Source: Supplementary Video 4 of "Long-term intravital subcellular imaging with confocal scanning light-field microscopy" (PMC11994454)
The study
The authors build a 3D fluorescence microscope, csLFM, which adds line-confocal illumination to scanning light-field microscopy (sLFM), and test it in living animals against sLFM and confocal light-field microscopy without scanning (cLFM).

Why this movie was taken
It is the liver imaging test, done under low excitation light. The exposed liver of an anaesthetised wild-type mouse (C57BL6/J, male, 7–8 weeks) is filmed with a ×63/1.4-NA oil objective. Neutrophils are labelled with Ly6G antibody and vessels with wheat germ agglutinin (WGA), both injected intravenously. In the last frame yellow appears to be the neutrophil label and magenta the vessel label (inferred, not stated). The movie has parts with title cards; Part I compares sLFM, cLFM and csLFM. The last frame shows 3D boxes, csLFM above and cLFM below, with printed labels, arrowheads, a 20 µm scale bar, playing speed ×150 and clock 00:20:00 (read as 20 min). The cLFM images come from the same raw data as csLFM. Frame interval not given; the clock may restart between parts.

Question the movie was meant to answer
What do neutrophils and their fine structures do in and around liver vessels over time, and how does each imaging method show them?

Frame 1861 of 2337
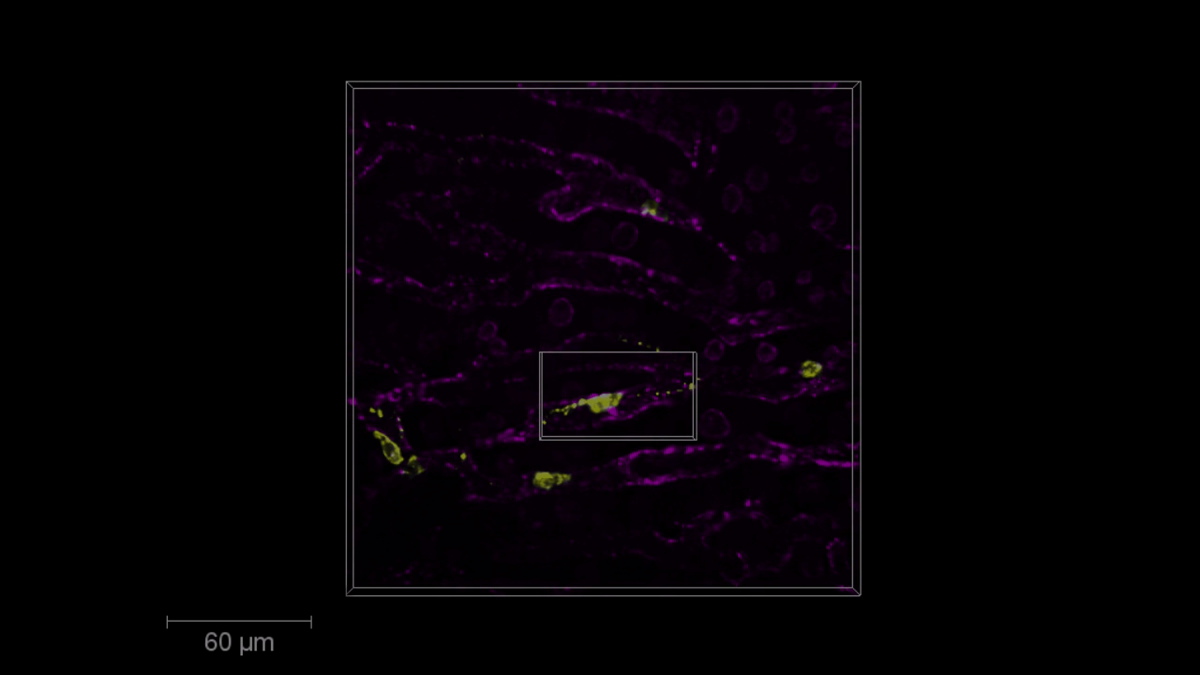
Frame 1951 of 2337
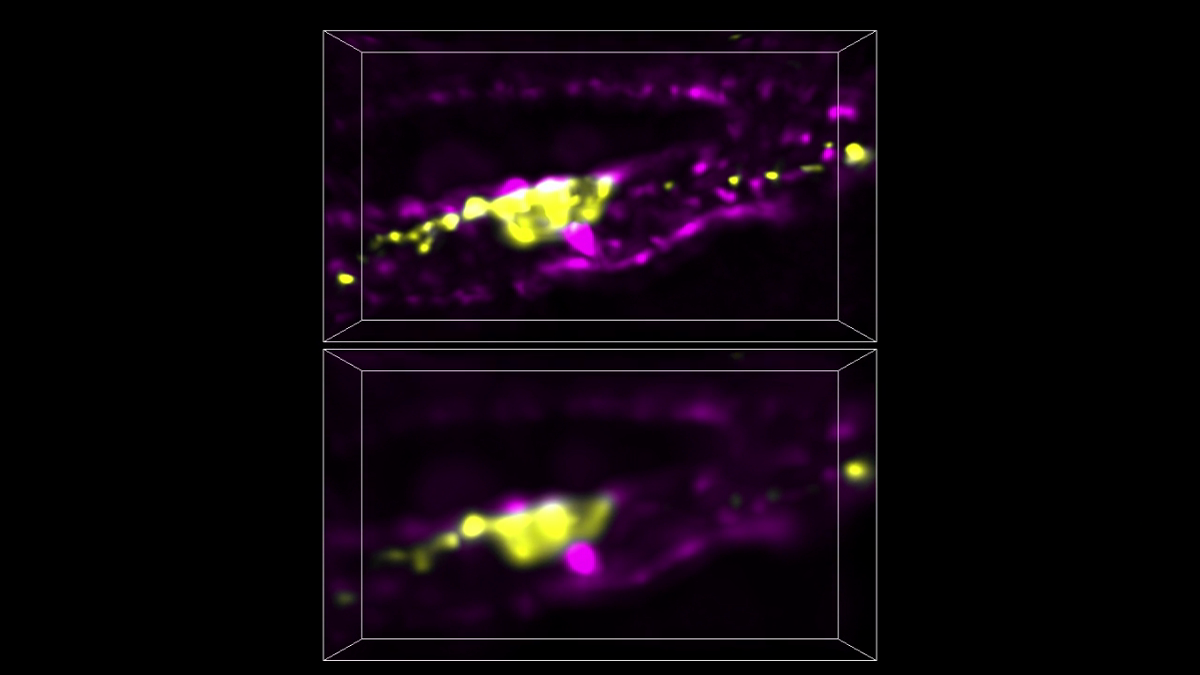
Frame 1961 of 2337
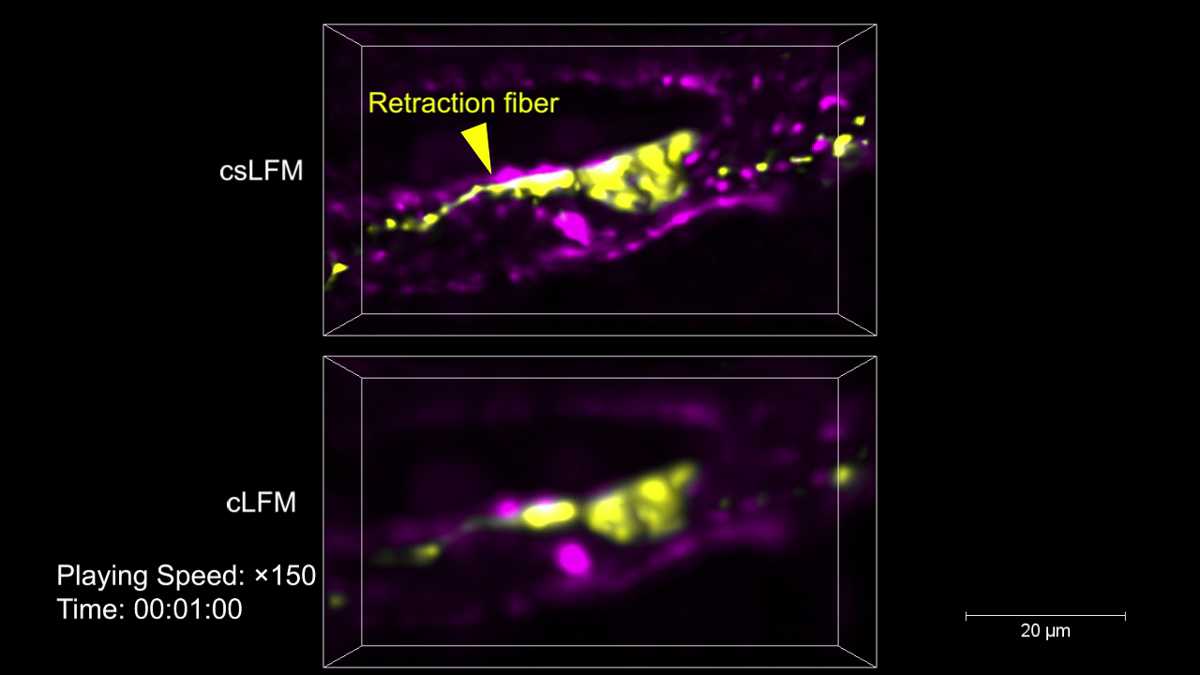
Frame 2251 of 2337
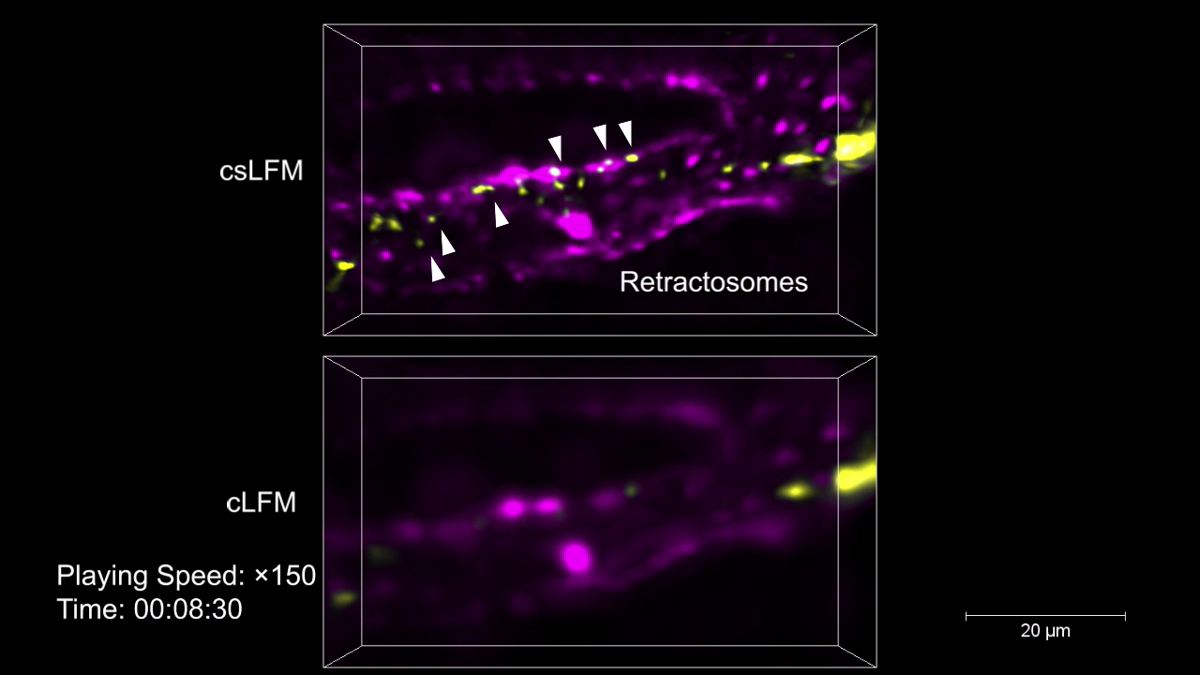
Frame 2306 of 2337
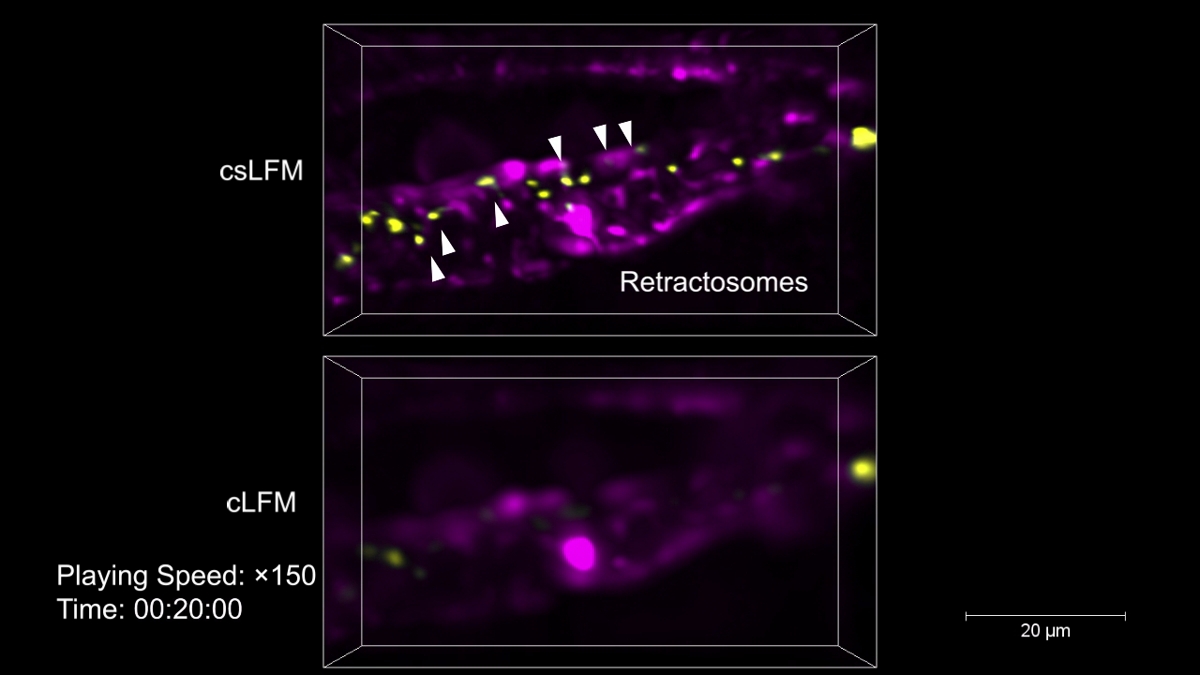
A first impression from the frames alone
A neutrophil follows a channel already lined with Ly6G remnants and crawls over them without removing them. A row of Ly6G specks about 30 µm long lies ahead of the cell at the start. The cell crawls along it, and three specks reappear within about 1 µm of their old places. Some remnants are therefore older than this passage and firmly held. The end-state specks mix old and new membrane, which affects retractosome counts. Guidance by the old trail is speculation, because a single channel would force the same path.

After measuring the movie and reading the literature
Three old specks outlast a passing neutrophil
In one liver vessel of one mouse, three of four neutrophil-labelled specks lying ahead of a crawling neutrophil were still in the same places, to within half a micrometre, after the cell had gone by.

A neutrophil in a liver sinusoid drags a tail, the tail breaks, and beads stay behind. The paper tells that story. The first reader noticed that beads also lie ahead of the cell before it arrives. That is correct, for one passage in one mouse.

What could not be tested comes first. There is no side view of this field, the cell's own depth could not be recovered, the label cannot tell membrane from antibody clumps, and the only other passage in the movie does not agree.

In the Ly6G-only channel at time zero, three compact specks (A, B, C) and a short bar (D) form a 17 µm row ahead of the cell. I combined the alternating loops into 41 timepoints and removed tissue drift using the vessel label. The cell covers the row in projection between about 1 and 8 min. From 8.5 to 20 min, A, B and C sit within 0.5 µm of their starting places, with spacing kept to 0.16-0.23 µm rms; random triplets do as well in at most 0.23% of trials. They cannot be followed while the cell is overhead, but fresh deposits landing so exactly is unlikely. D did not behave this way: fibre material was laid over it and it faded away. So 3 of 4 were kept.

Zoom parallax puts the specks within the depth range of the vessel-wall spots and near the cell's own trail, with about a tenth of the box as systematic error. They are probably in or on the same sinusoid. Contact with the cell, adhesion to the wall and origin from an earlier neutrophil are inferences. A bead string without a cell near the box makes an old trail plausible. Nothing supports guidance.

In the other mouse, one dim pair near the neutrophil's path was not retained. Counting both fields, 1 of 2 passages and 3 of 6 specks show persistence. The spleen movies cannot test it.

The source figure contains the evidence without comment. Fig. 4d at time zero shows the row ahead of the cell; at 13.5 min, 1 of 8 'retractosome' arrows points at D's site, already occupied before the cell came, though later overlaid. The other seven cannot be dated. The paper measures diameters, not production, so its numbers are hardly affected.

The nearest work I opened has cancer cells following and erasing fibroblast tracks in vitro; neutrophil trails credited with guiding later leukocytes are also known. What remains new is one in vivo passage that left three identified specks in place. It is a modest single case, and a reason to subtract what was there at time zero.

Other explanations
1. New specks deposited at the old places by chance. Against: constellation kept, chance at most 0.23% per time. For: position is not followed while the cell is overhead, and D gained fibre material. About 0.05 for A-C.
2. Specks outside the lumen (space of Disse, or inside endothelial or Kupffer cells) or at another depth, so that the cell passes only in projection. Against: parallax depths overlap wall and trail. For: systematic depth error about 0.1, cell depth unmeasured. About 0.2 outside the lumen; about 0.4-0.5 no direct contact.
3. Left earlier by this same cell after a reversal: not excluded, the movie starts with the cell in place. About 0.1.
4. Antibody aggregates or other debris caught on the wall: a bead row favours a trail, but the label cannot separate them. About 0.15.
5. Render, splice or drift artefact. Against: drift measured and removed, specks move with the vessel label. About 0.02.
6. Guidance by the trail: one channel, no branch choice; untested.

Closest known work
Nearest: PMC10431708 (opened, matching passages): fibroblast membrane tracks anchored by β5-integrin persist on glass; cancer cells adhere to, follow, engulf and erase them. Same: a later cell meets anchored membrane remnants. Differs: in vitro, other cells, remnants removed, controls done. 
PMC7806483 (opened, passages): neutrophil trails form by integrin-dependent detachment of the tail and are said to guide following T cells and monocytes. Differs: no individual remnant followed through a neutrophil passage in the passages read.
PMC10703694 (opened, passages): retractosomes and fibres remain as a network after L929 cells leave; in vitro, no second cell in the passages read.
PMC10897202 (not opened, search opening only): extracellular vesicles from neutrophils in liver sinusoids during endotoxaemia.
PMC11994454 (source, opened): shows the specks in Fig. 4d without comment.
Left as new: one in vivo passage in which three identified Ly6G specks keep their places as a neutrophil goes by.

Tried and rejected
'Without removing them' as a general statement: rejected, D was lost and the other field's pair was not kept. Guidance: no branch choice. Brightness as evidence for no loss: display near saturation, and B fell by 31%. Cell depth by parallax: unusable values. Dating the row that emerges beneath the cell: it is separate from the still-intact fibre at 2-2.5 min, but only some specks lie near the A-D line (residuals -0.35 to -0.09 µm; others 1 to 3 µm off), so older origin is only suggestive. 'Affects the retractosome count': only 1 of 8 arrows sits at a site shown to be occupied earlier, and the paper reports no count.

